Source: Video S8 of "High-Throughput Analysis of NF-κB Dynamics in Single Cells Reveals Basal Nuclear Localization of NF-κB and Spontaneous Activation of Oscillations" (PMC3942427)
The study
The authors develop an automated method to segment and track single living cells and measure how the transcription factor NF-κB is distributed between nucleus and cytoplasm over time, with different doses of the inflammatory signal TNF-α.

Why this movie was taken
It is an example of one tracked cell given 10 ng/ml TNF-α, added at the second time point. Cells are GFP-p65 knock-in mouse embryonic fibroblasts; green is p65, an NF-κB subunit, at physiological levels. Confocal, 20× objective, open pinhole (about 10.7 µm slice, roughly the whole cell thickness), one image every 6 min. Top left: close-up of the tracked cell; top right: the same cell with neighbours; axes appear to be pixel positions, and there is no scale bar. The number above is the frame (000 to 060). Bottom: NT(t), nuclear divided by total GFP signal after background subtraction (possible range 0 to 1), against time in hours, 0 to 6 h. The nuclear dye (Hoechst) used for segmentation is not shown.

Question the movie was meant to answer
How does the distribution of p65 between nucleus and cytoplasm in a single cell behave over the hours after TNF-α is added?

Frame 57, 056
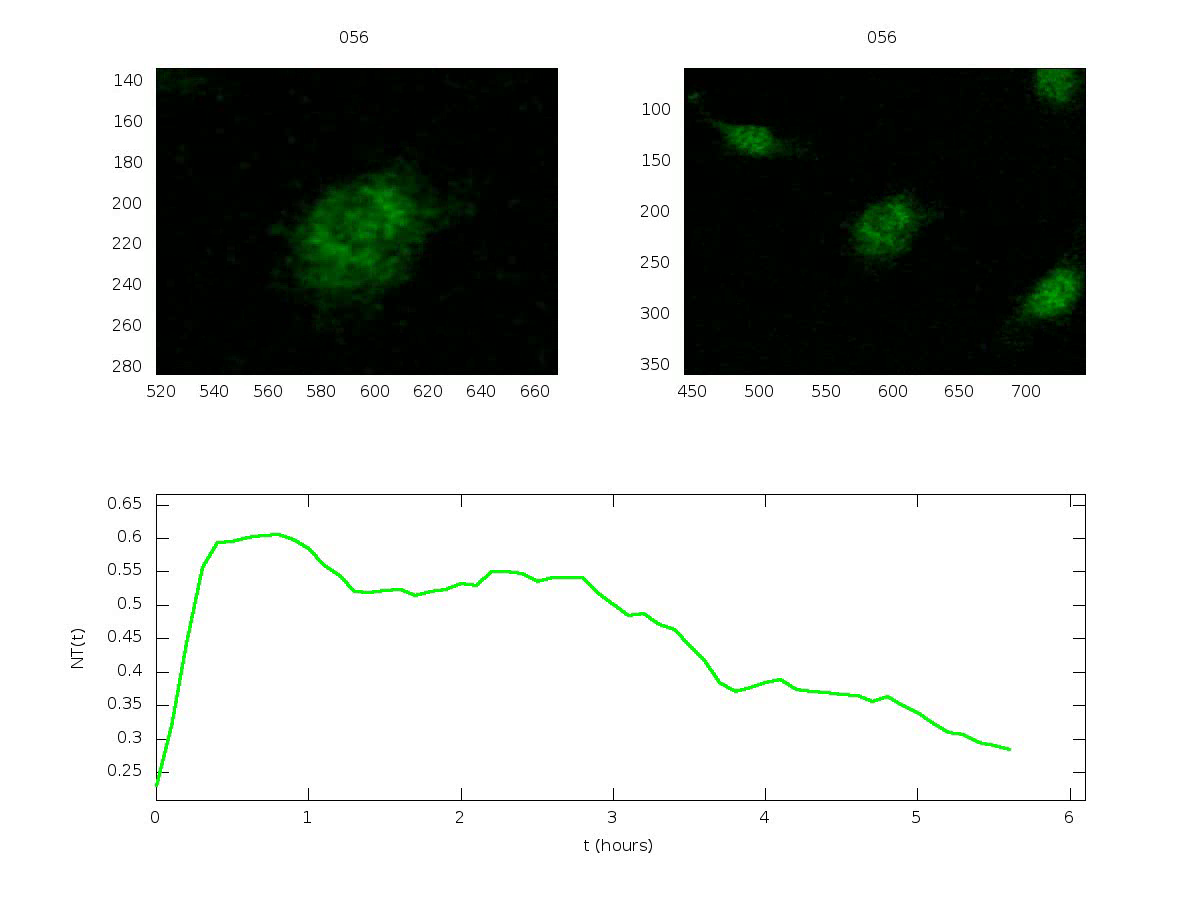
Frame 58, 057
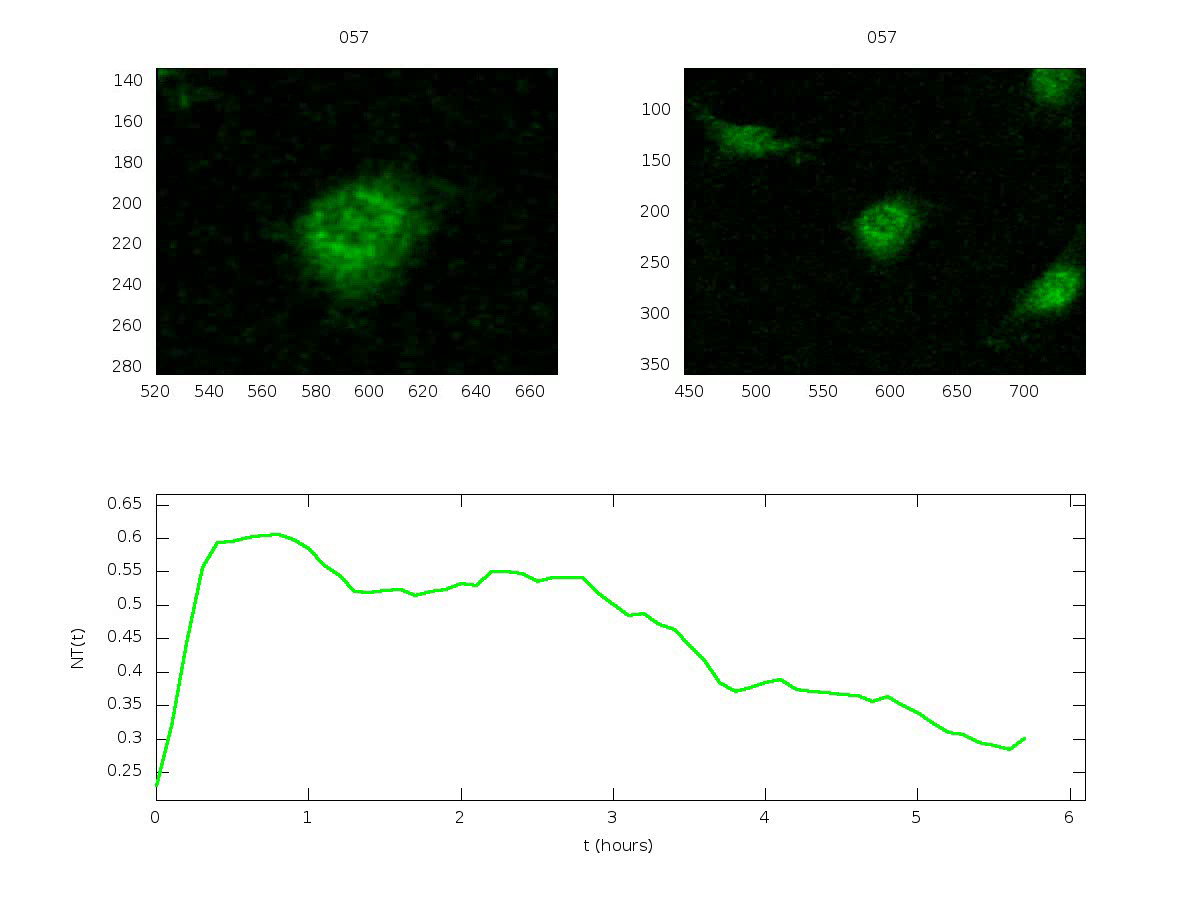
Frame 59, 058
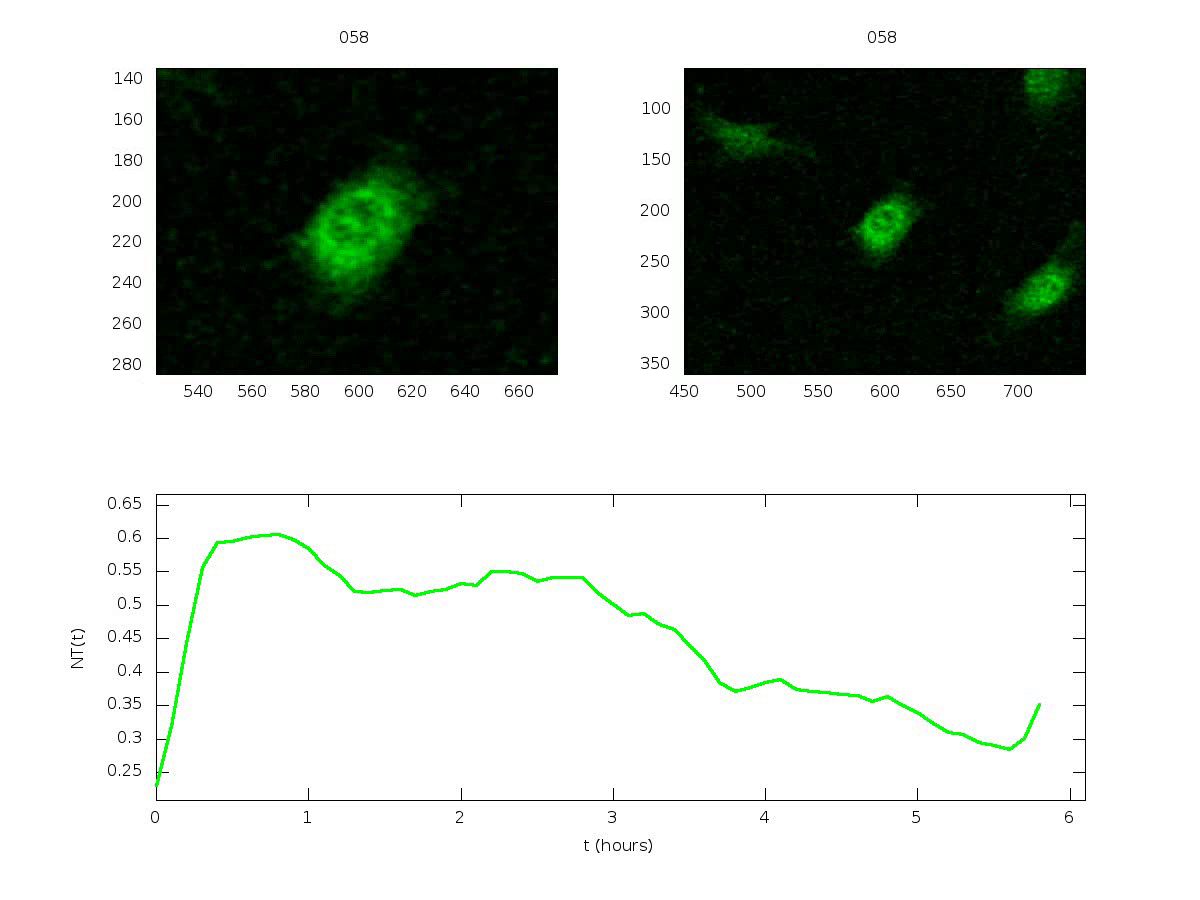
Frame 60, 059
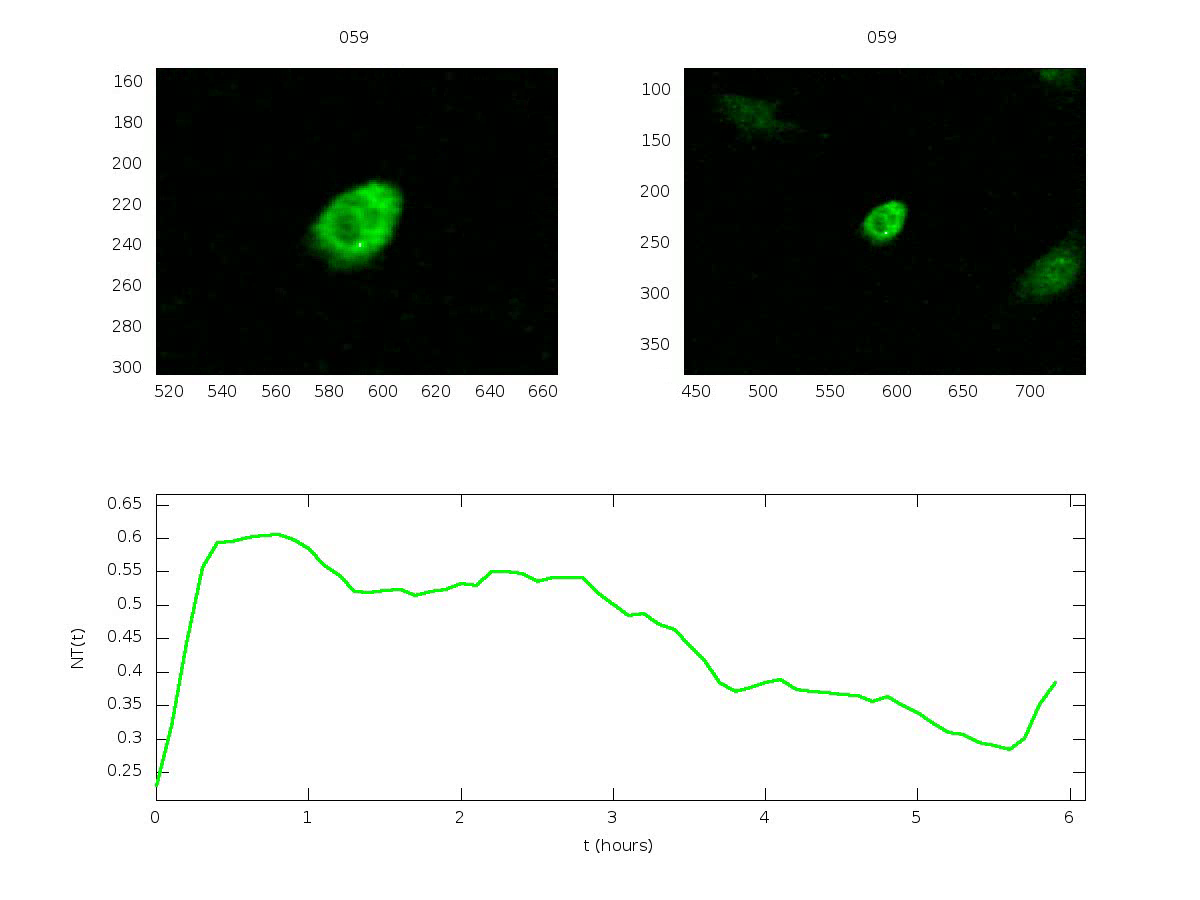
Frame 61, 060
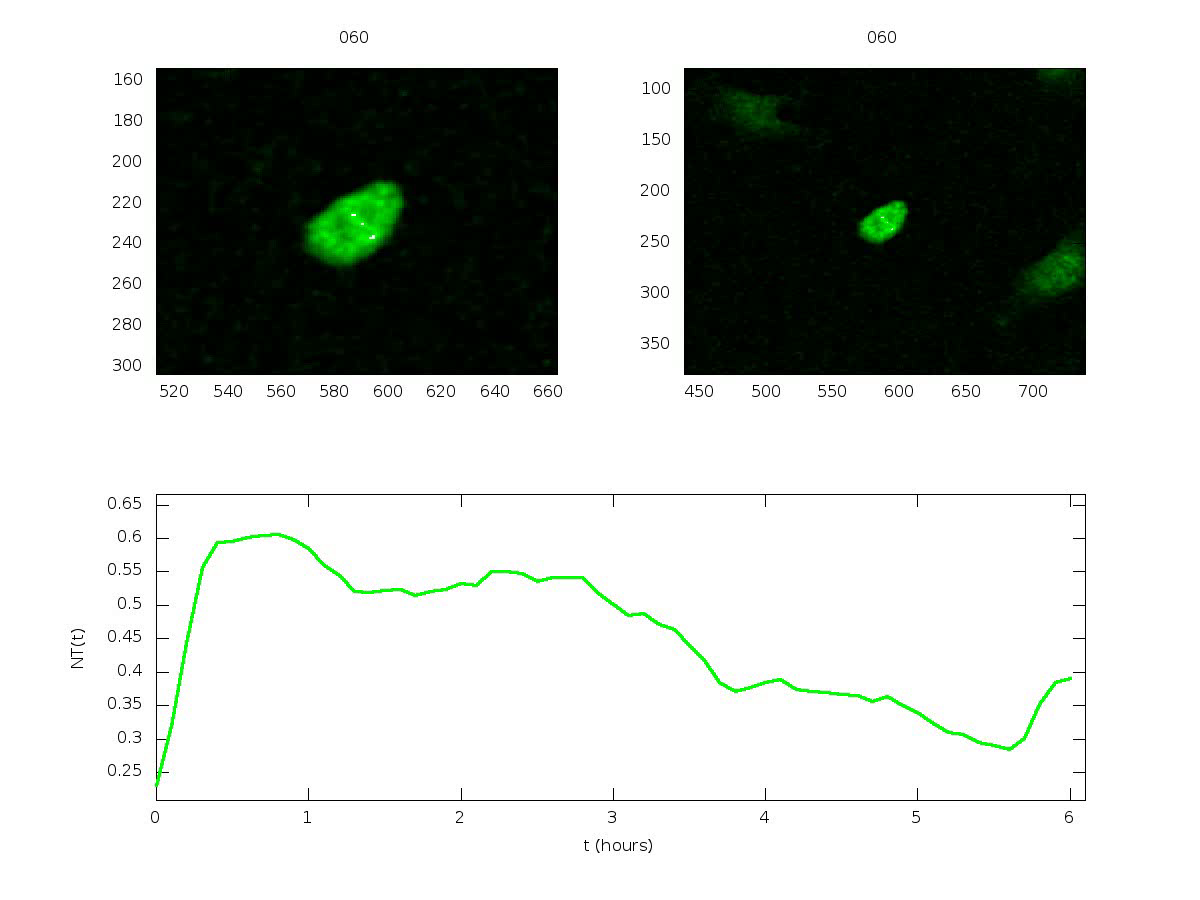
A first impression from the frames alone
NT rises while no bright nucleus forms, so geometry may mimic p65 re-entry. Seen: NT climbs from about 0.285 to 0.39 as the cell narrows and contracts. In frames 59 and 60 a brighter rim surrounds dimmer central areas, unlike frames 3 to 5, where real entry made the nucleus the brightest part. Inference: contraction probably stacks cytoplasm over the segmented nucleus and shrinks the cell area outside it, raising the ratio without import. NT also turns up in frame 58, when shape has barely changed, so a small true entry could come first. An automated pipeline could score this as an extra NF-κB peak.

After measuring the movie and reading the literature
NF-κB score rises as one cell rounds up
At the end of the film one cell pulls in and rounds up, perhaps to divide, and its automatic "nuclear NF-κB" score climbs although the middle of the cell does not brighten relative to its surroundings, as it did when NF-κB really entered the nucleus; the cause was not tested directly.

What could not be tested comes first: Video S8 hides its nuclear dye and ends before the cell's fate is seen, so the cause of the final rise is inferred.

Fibroblasts given TNF send p65 into the nucleus within minutes, tracked here as NT, the share of GFP under the nuclear mask. At the start of S8 this is plain: the cell centre goes from 0.92 to 2.14 times its mid-depth ring. At the end NT rises from 0.285 to 0.391 in 24 minutes, but the cell pulls in, its area more than halves, and the centre ratio falls from 1.43 to about 1.0. Frame 60 shows a dim patch in a bright, compact cell. The observation is confirmed in this one cell.

The first reader's contraction account is only partly supported. Most of the rise (0.066) comes by frame 59, before the large collapse, when area has fallen 23% by one threshold and hardly at all by another. When area then halves, NT gains little. A fixed mask under a shrinking outline does not fit; the mask or the nuclear share must change too. A small real entry in frames 58-59 is not excluded.

Rounding at mitosis fits better. In Video S5 the authors drew contours. Cell 005 rounds, is followed four more frames, is dropped, and is two daughters by frame 61. Its NT goes from 0.12 to 0.31 in one 6-minute step: 1 of 1 tracked rounding cells measured. The method has a fault: it reads true entry in another cell as 0.56 against 0.52 plotted, but reads that cell's starting value as 0.10 against about 0.20. The jump may therefore be nearer 0.1. Area change alone would give about 0.25; the nuclear/cytoplasmic mean also climbs above one, which stacked cytoplasm alone does not explain and an opened envelope might. Total signal falls by frame 55. S7 also drifts up slightly at its end without rounding.

Apoptosis remains possible for S8. The paper discards mitotic and apoptotic cells and warns about thicker shapes, and an earlier study of the same cells excluded dividing ones. What is added is a size and timing in two cells. The S8 rise is not a scored peak, since no fall follows, and it lies beyond the 5-hour window. One of three Fig 6A insets looks compact at a spontaneous peak; no spontaneous peak was measured, so this is only a lead.

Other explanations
1. True p65 re-entry. For: NT begins to rise in frames 58-59 before the large collapse, and the S5 mean ratio goes above one. Against: centre/mid-ring falls to about 1.0 in S8 while the outline collapses. Main cause 0.12; a small part in frames 58-59, 0.3.
2. Apoptotic shrinkage as the reason for rounding. For: TNF present, quick shrinkage, no division seen. Against: smooth outline, no blebs or fragments seen, resembles the dividing S5 cells by eye. About 0.25. It would give the same false rise.
3. Display, focus or gain artefact. For: gain changes in frames 58-61 also affect neighbours. Against: NT is a within-cell ratio and only this cell compacts. About 0.05.
4. Segmentation change (mask or outline jump, or dim processes lost). Not testable in S8, because its contours are hidden; it overlaps with the main reading. About 0.1 as a contributor.

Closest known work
Nearest, opened by keyword: PMC2747007. Same GFP-p65 knock-in fibroblasts and nuclear:total measure; it excluded cells that divided or died, with hand-drawn nuclei. The hazard is already handled there by exclusion. Left as new: only a measured size and timing of the rise in two cells that passed through an automated pipeline for a few frames.
PMC3942427 (source, opened): states exclusion and the cubic-cell caveat; the rise is not described in passages read.
PMC3220678 (opened by keyword): STAT1 translocation, shape change and movement treated as confounders; not rounding or mitosis.
PMC4869934 (opened by keyword): RelA dynamics over the cell cycle; passages read do not address a false rise at mitotic entry.
PMC8014196 (not opened, search result): review of mitotic entry.
Other searches showed nothing closer; title-and-abstract search cannot prove absence.

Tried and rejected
Looked for the S8 field in S5 and S1/S2 to see its Hoechst mask and fate: different fields. S5 cell 005 frame 30 gave NT 0.79 because the outer contour was not recovered; discarded. Frame 53 failed and was remeasured at 0.27, lower than frame 52, with a tail in the outline. Absolute brightness rejected because gain varies. Pure contraction with a fixed mask rejected as the full explanation. The order of NT and shape left unresolved.

